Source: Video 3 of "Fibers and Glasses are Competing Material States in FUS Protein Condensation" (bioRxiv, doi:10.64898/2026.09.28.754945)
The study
The authors work with purified wild-type FUS protein tagged with mGFP, in vitro, without cells. FUS separates into dense liquid-like droplets (condensates) and a surrounding dilute phase, and it can also form amyloid fibers. They study how fiber growth relates to the two phases.

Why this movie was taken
It appears to belong to a test in which 5-10 µm glass particles, coated with FUS, were added as nucleation sites to a phase-separated sample. The file is not described individually; this match is inferred from the video order and the frames. The large object in the centre is presumably the glass particle, although its outline is irregular and the paper calls the particles spherical. The round bright bodies are condensates. Single panel, confocal fluorescence; green is FUS-mGFP and reports all FUS, whatever its state. No separate amyloid dye channel is labelled. The printed clock runs from 0 to 70 min; its zero point is not explained. Scale bar 10 µm.

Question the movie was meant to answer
Does FUS form fibers in this sample, and if so, where do they arise relative to the glass particle, the dilute phase and the condensates?

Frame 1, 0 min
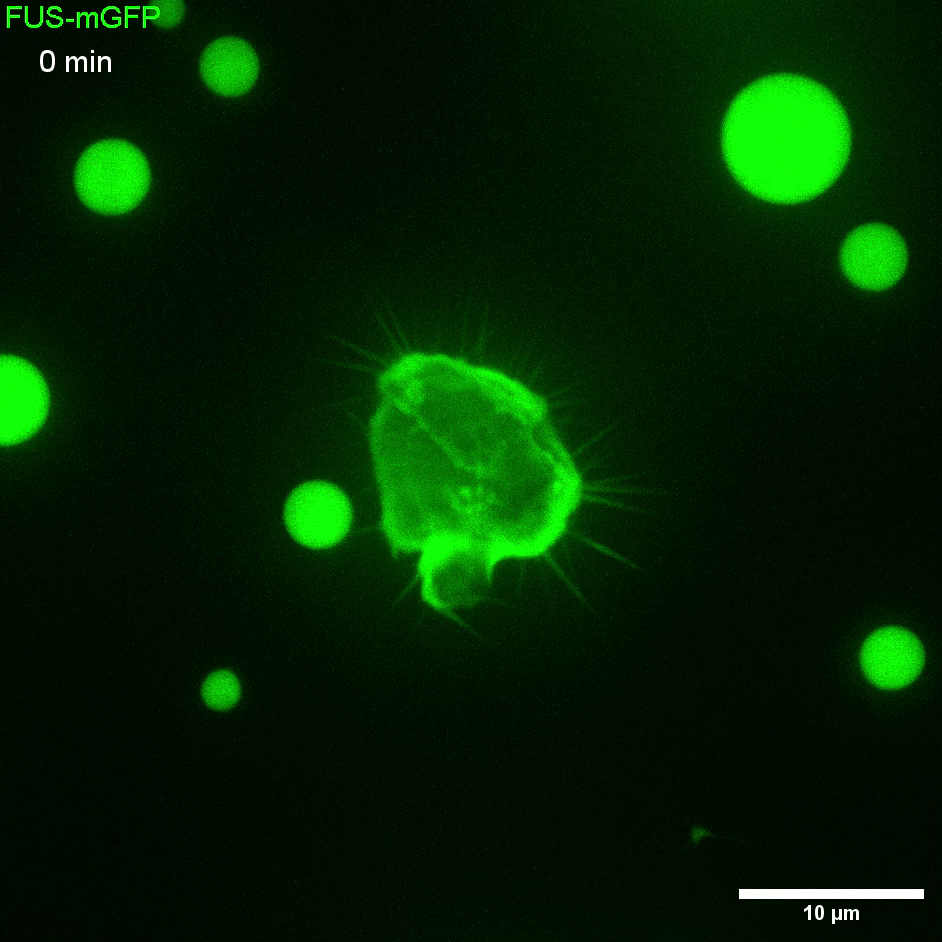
FUS, an RNA-binding protein with a disordered, prion-like N-terminal domain, is here split between two coexisting phases. Many weak, short-lived contacts hold it in dense condensates, which exchange molecules with a dilute phase at much lower concentration. At equilibrium FUS has the same chemical potential in both phases, so concentration alone does not say where fibers should form. Fibers also need a nucleus, usually the slow step, after which monomers can add to the ends. The FUS-coated particle supplies a surface that may lower that barrier, and the experiment asks which phase then feeds growth.

Fiber formation has already begun at clock zero, so the nucleation step itself has been missed. Straight, thin fibers radiate from the particle's FUS-rich rim into the dilute phase, the longest reaching about 5 µm. Their stiffness and outward orientation suggest ordered assemblies anchored at the surface, probably amyloid, though mGFP cannot establish that. The condensates, roughly 2–7 µm across, are round and smooth-edged, as surface tension would make a liquid. One lies only 1–1.5 µm from the particle, and a faint fiber already spans the gap and meets its edge, so this condensate appears to be in fiber contact; any part of the fiber inside it would be hidden by its brightness. A small FUS speck far from the particle bears thin projections, possibly a second nucleation site.

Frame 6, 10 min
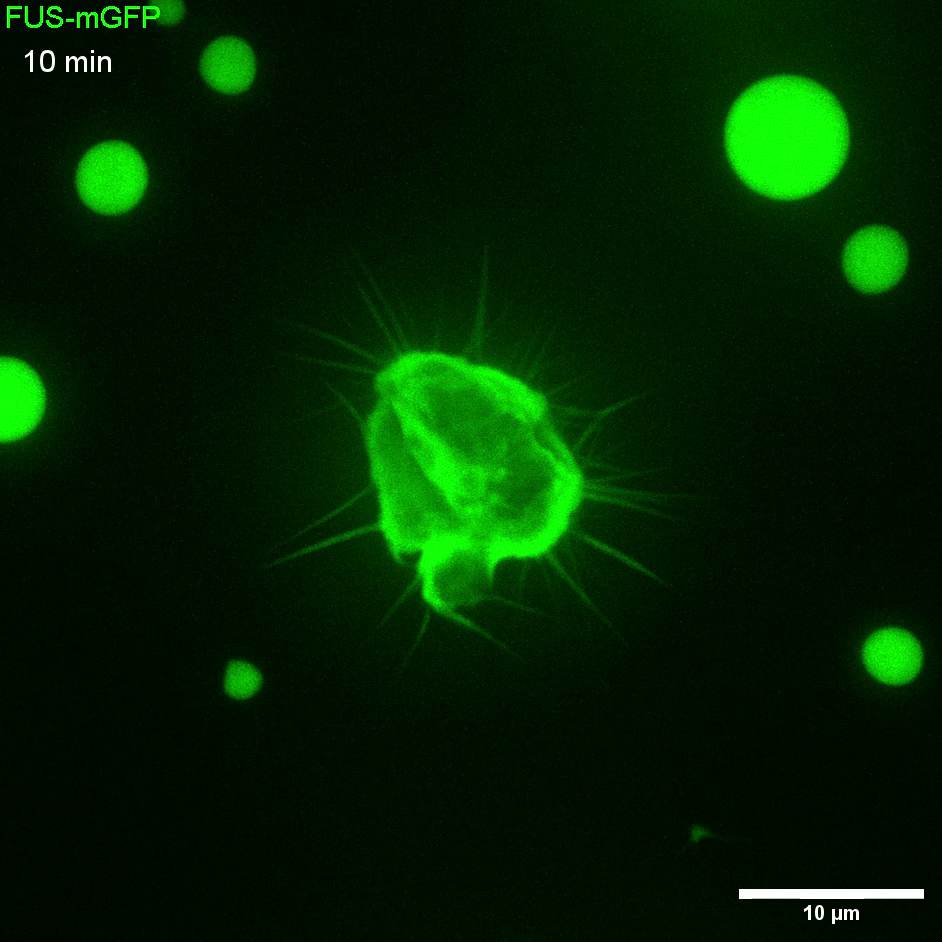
The fibers are elongating from their free ends into the dilute phase while still rooted on the particle. Those that can be matched gain roughly 2-3 µm in 10 min, about 0.2-0.3 µm/min, and more are now visible. Monomers probably add at the tips. The surviving condensates are slightly smaller, the largest falling from about 7.0 to 6.7 µm across. That fits condensates releasing FUS to replenish a dilute phase drained by the fibers, although a small focus shift could mimic it.

The condensate that a fiber touched at clock zero has gone, and the particle has probably captured it. Similar-sized ones lost under a tenth of their diameter, so dissolution alone is unlikely, and the particle brightened in the same interval, most on the half that faced the condensate and along an internal ridge. Loss from the focal plane is not excluded. From the bridging fiber's root a fiber nearly 7 µm long now crosses the vacated space. At the tip speed of its neighbours it would already have been about 4 µm long at clock zero, so it probably ran into or past the condensate, hidden by its glow. The small condensate below has moved about 1.3 µm toward the particle and lost some roundness, while the particle stayed put. An unseen fiber may have pulled it, or a FUS gradient may have driven it (diffusiophoresis).

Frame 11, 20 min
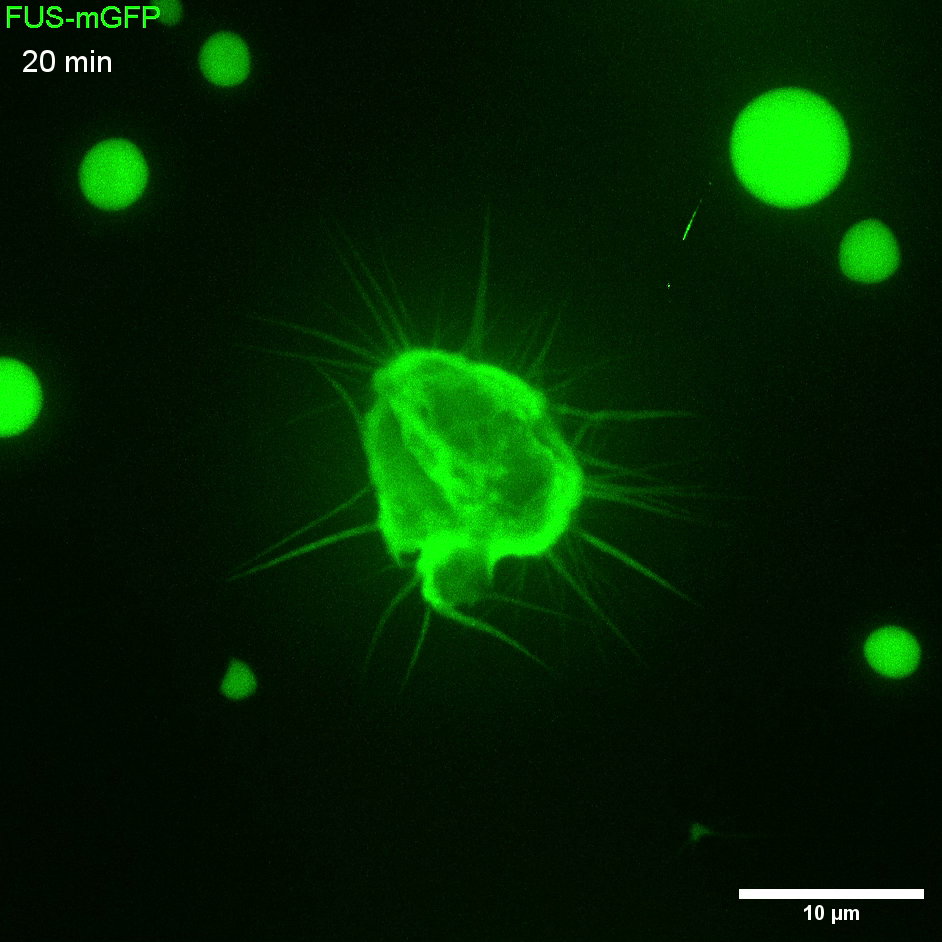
The dilute phase keeps feeding fiber growth while the condensates act as a shrinking reserve. Fibers that can be matched gain about 1.5-2.5 µm at their outer ends, so elongation continues near 0.2 µm/min, now with no visible contact with a condensate. The condensates lose about 0.1-0.3 µm in diameter, the largest falling from 6.7 to 6.4 µm. Shrinkage now spans two intervals and most condensates, so a focus shift alone is less likely. FUS is probably leaving them, diffusing, and adding to fiber tips. The particle itself gains far less FUS than in the previous interval, and its ridge hardly brightens, which supports a single capture of the neighbouring condensate rather than steady build-up.

On the side facing the largest condensate, two fibers that met in a Y now share a longer, thicker outer stretch that has swung sideways, suggesting lateral bundling. The distant speck's projections have become clearer, supporting a second nucleation site. The small condensate has a pointed end and its counterpart near the largest one is slightly egg-shaped, perhaps pulled by unseen fibers or stiffening. The sharp isolated streak is thinner than the fibers and may be a scan artefact.

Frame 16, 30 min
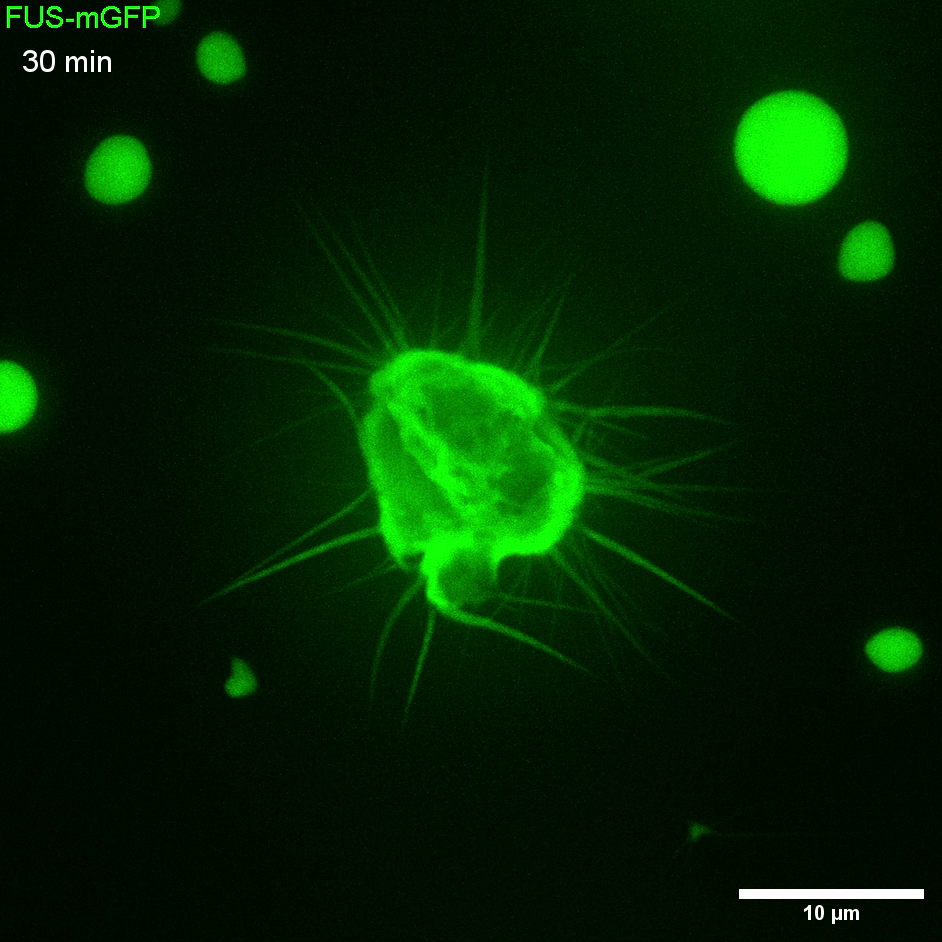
FUS fibers are still elongating steadily into the dilute phase. Tips that can be matched advanced about 2-2.5 µm, so the rate has held near 0.2 µm/min while the condensates keep shrinking, the largest from about 6.4 to 6.1 µm across. A steady rate suggests that dissolving condensates hold the dilute FUS concentration near saturation, buffering the fibers' supply. Growth still proceeds without visible contact with a condensate, and further long fibers have appeared on the side facing the largest one.

The smaller condensates are losing their liquid-like shape. The one below the particle has a notch in its flank, on a side that does not face the particle, the one beside the largest is flatter on one side, and another has become lemon-shaped. A simple liquid would round up, so fibers inside or out of focus may be holding these surfaces, or the FUS may be stiffening with age. The notch's position makes a pull from the particle's own fibers a poor explanation for it. The largest condensate remains round. The isolated streak has vanished, which fits an artefact or passing object rather than an anchored fiber.

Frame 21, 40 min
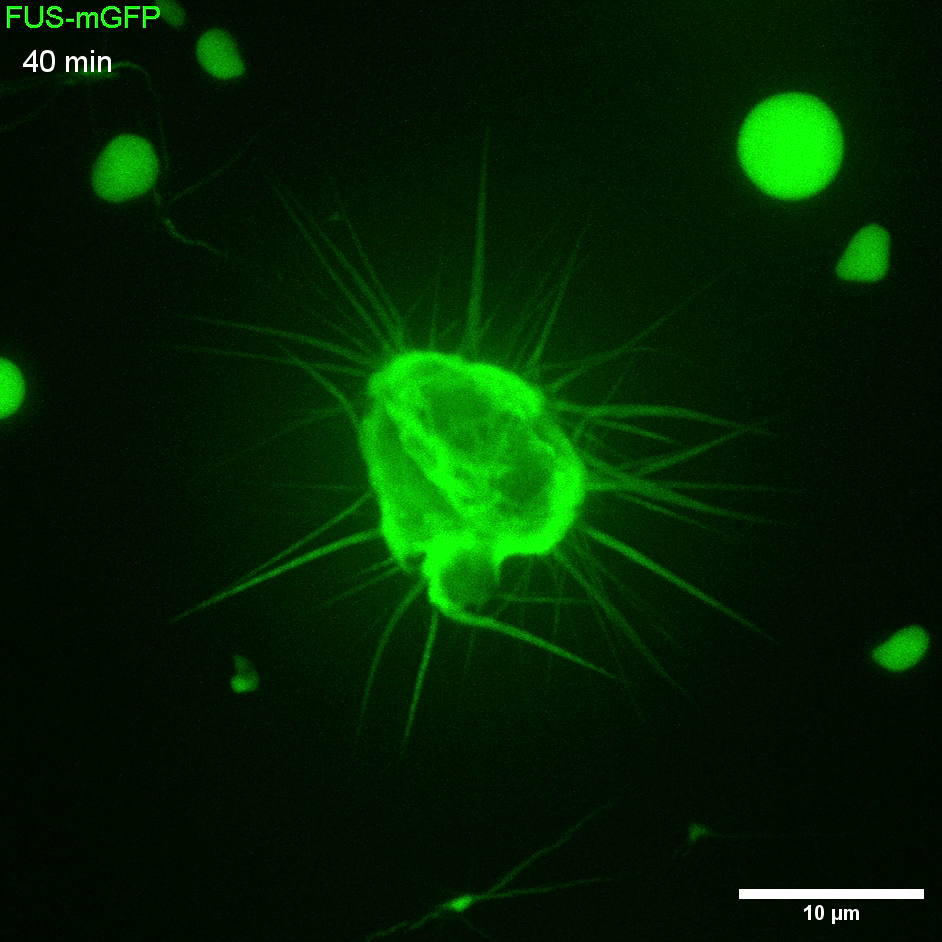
Fibers are still drawing on the dilute phase: matched tips on the particle advanced about 1.5-2.5 µm, again near 0.2 µm/min. The largest condensate shrank from about 6.1 to 5.7 µm across, nearly a fifth of its volume if spherical, while remaining round. The smaller condensates are changing differently. Their outlines lose only about 6–15% in area, but their FUS signal falls by 20–28%, so they are thinning in depth or losing density faster than they narrow. Bleaching alone is unlikely, because the particle in the same field brightens.

Two fiber assemblies not rooted on the particle have appeared: a bent, branched network by the condensate left of the particle, and a bright node with arms several micrometres long below it. At the measured rate a tip gains only about 2 µm per interval, so they probably drifted or settled into focus already grown, implying other nucleation sites. One strand meets or overlaps that condensate's edge, the first possible contact since the bridged condensate vanished.

Several smaller condensates have become angular, with corners or pointed ends, so unseen fibers may be pulling their surfaces, though stiffening remains possible. The smallest has split into a bright bead and a dimmer remnant, perhaps as it dissolves around fibrous material.

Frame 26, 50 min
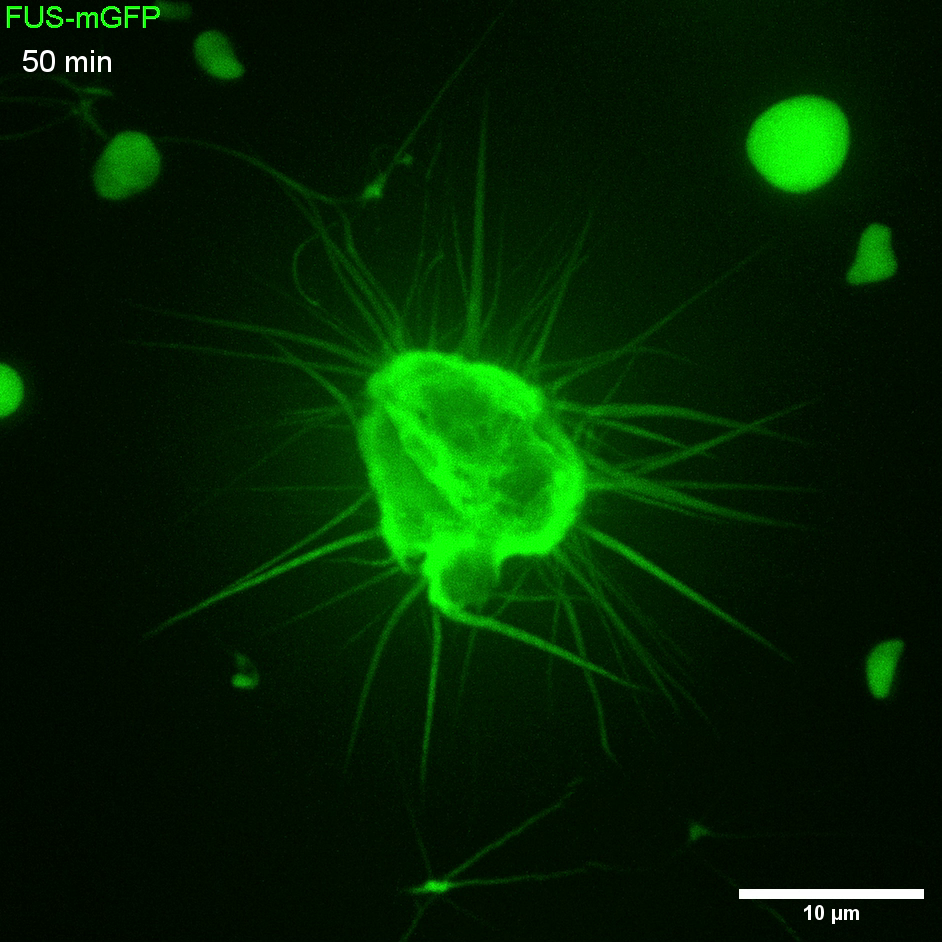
The fibers and condensates are becoming mechanically as well as chemically coupled. Matched tips on the particle still advance about 1.5-2.5 µm into the dilute phase, while the largest condensate shrinks from about 5.7 to 4.9-5.5 µm across, so the reserve keeps draining without visible contact with the particle's fibers.

That condensate has now lost its roundness, and its flattest stretch is on the side away from the particle, between two blunt corners. Smaller ones have hollowed flanks, and the lemon-shaped one is now an upright half-moon that has also turned and shifted by about 1.5 µm as a body. The left condensate keeps its outline but loses roughly a quarter of its FUS signal. Free liquids would round up, so fibers probably hold these surfaces, or aged, gel-like FUS dissolves unevenly; both may act.

A node with long arms now sits above the particle, and a curved strand links its vicinity to the left condensate's edge, strengthening the case for contact there. It may be the earlier network, displaced. Nearby particle fibers are bent, one into a hook, probably by entanglement. The lower node shifted about 1.6 µm with its arms, supporting drift of preformed assemblies.

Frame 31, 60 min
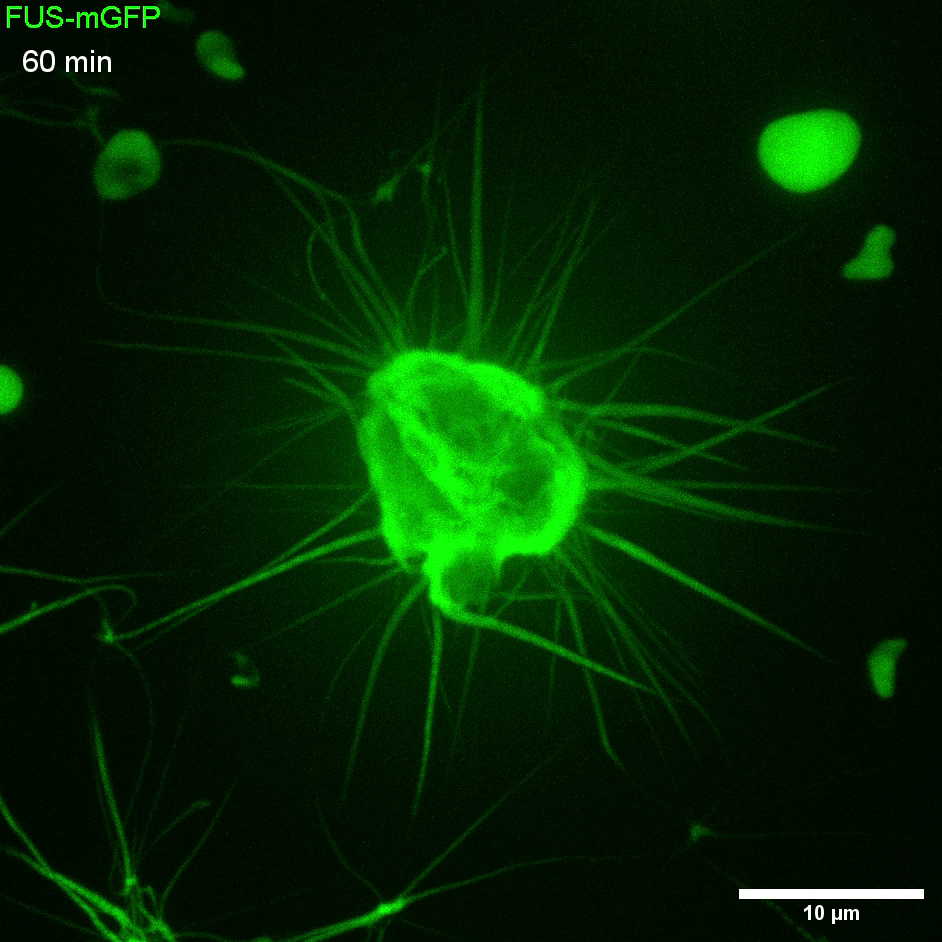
Fibers keep consuming dilute FUS while the condensates now drain unevenly instead of shrinking as free droplets. Matched particle-rooted tips advance about 2-2.5 µm, still near 0.2 µm/min. The largest condensate loses roughly 15% of its cross-section, almost all across one axis (about 5.2 to 4.4 µm), with its other width unchanged. The side away from the particle, already the flattest, flattens further, and the nearest visible fiber tip remains about 1.5 µm off, so particle fibers alone are a poor explanation for its shape.

Smaller condensates become more concave, one now crescent-like, and again lose FUS signal faster than outline. The left one develops a dim centre while keeping its outer size. That suggests FUS leaving from within a stiffened or fiber-held shell, although a cup-shaped surface in focus would look similar.

A large network of fibers over 10 µm long has entered below and left of the particle, too fast for tip growth, so probably by drift. One particle fiber now meets its outlying node, and a sharply bent strand seems to join another to the left condensate. Faint threads also lead from particle fibers toward the distant speck, beginning to link the separate assemblies.

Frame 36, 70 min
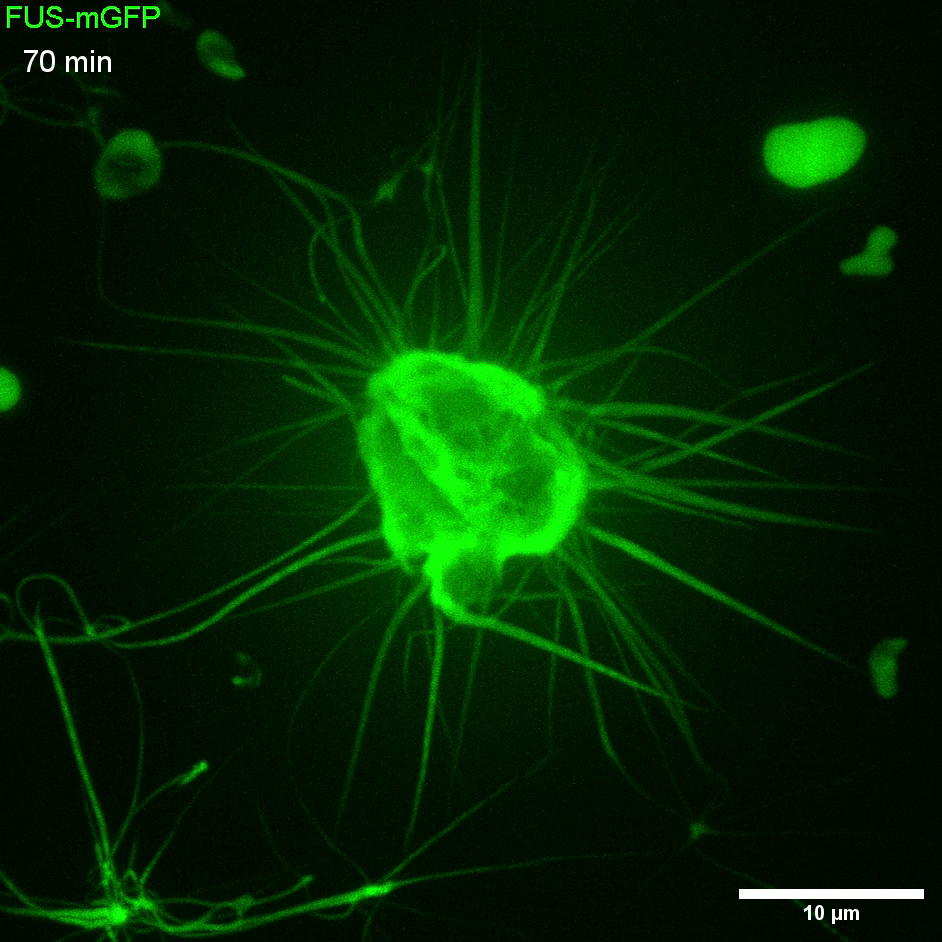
FUS fibers are still growing from the dilute phase while the condensates collapse unevenly. Matched particle-rooted tips advance about 1-2 µm, so growth is similar or slightly slower. The fiber running toward the largest condensate gains about 1.4 µm, and its tip now passes along the condensate's flank about 1 µm away, so draining still needs no visible contact with that fiber.

That condensate thins again across one axis (about 4.5 to 3.8 µm), keeps its 5.5 µm width, and is now slightly concave on the side away from the particle. A free liquid would not hold a dent, so out-of-focus fibers or an aged, gel-like material probably do. The left condensate's dim centre widens within a nearly unchanged outline, which favours a persistent shell, though a cup shape remains possible.

The separate fiber assemblies are now joined into one network. At least two particle fibers reach the distant speck, and an arm of the lower node meets another particle fiber at a kink. The lower-left network has shifted and its strands loop, while adjoining particle fibers have bent, suggesting drift loads and buckles linked fibers. Overall, visible fibers are centred on the particle and other nodes, with condensates probably serving as the reservoir.

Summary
FUS moves between three states here: condensates, a dilute phase and fibers. Fibers already stand on the particle at 0 min, up to about 5 µm long, so nucleation was missed; one of them already touches a neighbouring condensate, which is gone by 10 min. From 0 to 70 min tips advance into the dilute phase at roughly 0.2 µm/min, and one matched fiber grows from about 4 to 16 µm. Meanwhile the largest condensate shrinks from 7.0 µm across to about 5.5 by 3.8 µm. The simplest reading is that tips consume dilute FUS and condensates release more, holding the supply near saturation. Smaller condensates lose roundness from 10–20 min and the largest by 50 min. From about 30 min the smaller ones dim faster than their outlines shrink, and by 70 min several are bent or dented and the left one has a dim centre. Fiber assemblies not rooted on the particle come into view from 40 min, probably by drift, and by 60–70 min strands link particle, nodes, the distant speck and one condensate.

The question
Partly answered. FUS forms fibers, and the visible ones are centred on the particle surface and separate small nodes, then lengthen into the dilute phase. The 10, 20 and 30 min frames show this best: tips advance without visible condensate contact while condensates shrink. The study's companion movie of a bleached fiber agrees, since new length appears beyond the bleached stretch, at the end away from the condensate. No fiber is seen starting from a condensate, but that is weak evidence: in the companion movies a dye-positive fibrous shell on a condensate is barely visible in the mGFP signal. The movie does not show the first nucleation or events outside the focal plane. With no amyloid dye or particle-free control, it cannot prove that the fibers are amyloid, that glass is required, or that condensate FUS ends up in them. For the hnRNPA1 low-complexity domain, fibrils are likewise proposed to draw on the dilute phase or on dissolving droplets (PMC10533390).

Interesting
1. Condensates keep dents and corners (20–70 min), and several dim inside a largely kept outline. In a companion movie, shell-bearing condensates crumple and darken in part, and a condensate without visible dye deforms after fibers fill its surroundings, while another isolated condensate mostly shrinks as a sphere. Fibrous shells or fiber contacts are therefore a good guess, with ageing into a gel still possible. Dimming alone is not decisive, because the round one also dims as it shrinks. Test with z-stacks, an amyloid dye, and photobleaching of rim and centre.

2. Tip speed stays nearly constant while the condensates drain, which suggests they buffer dilute FUS. Moderately sure, since intensity was not calibrated. Test by measuring dilute FUS over time, and by comparing growth with condensates removed, or with condensates photoconverted to see whether their FUS reaches the tips.

3. The fiber-bridged condensate beside the particle vanishes between 0 and 10 min as the particle brightens, most on the side that faced it, and that gain then nearly stops. Capture and spreading is likely but unseen; a companion movie shows a small condensate vanishing beside a fiber-bearing one that enlarges. Fibers probably also bundle laterally, given the merging Y at 20 min. Test with faster volumetric imaging and electron microscopy of fiber bases and tips.

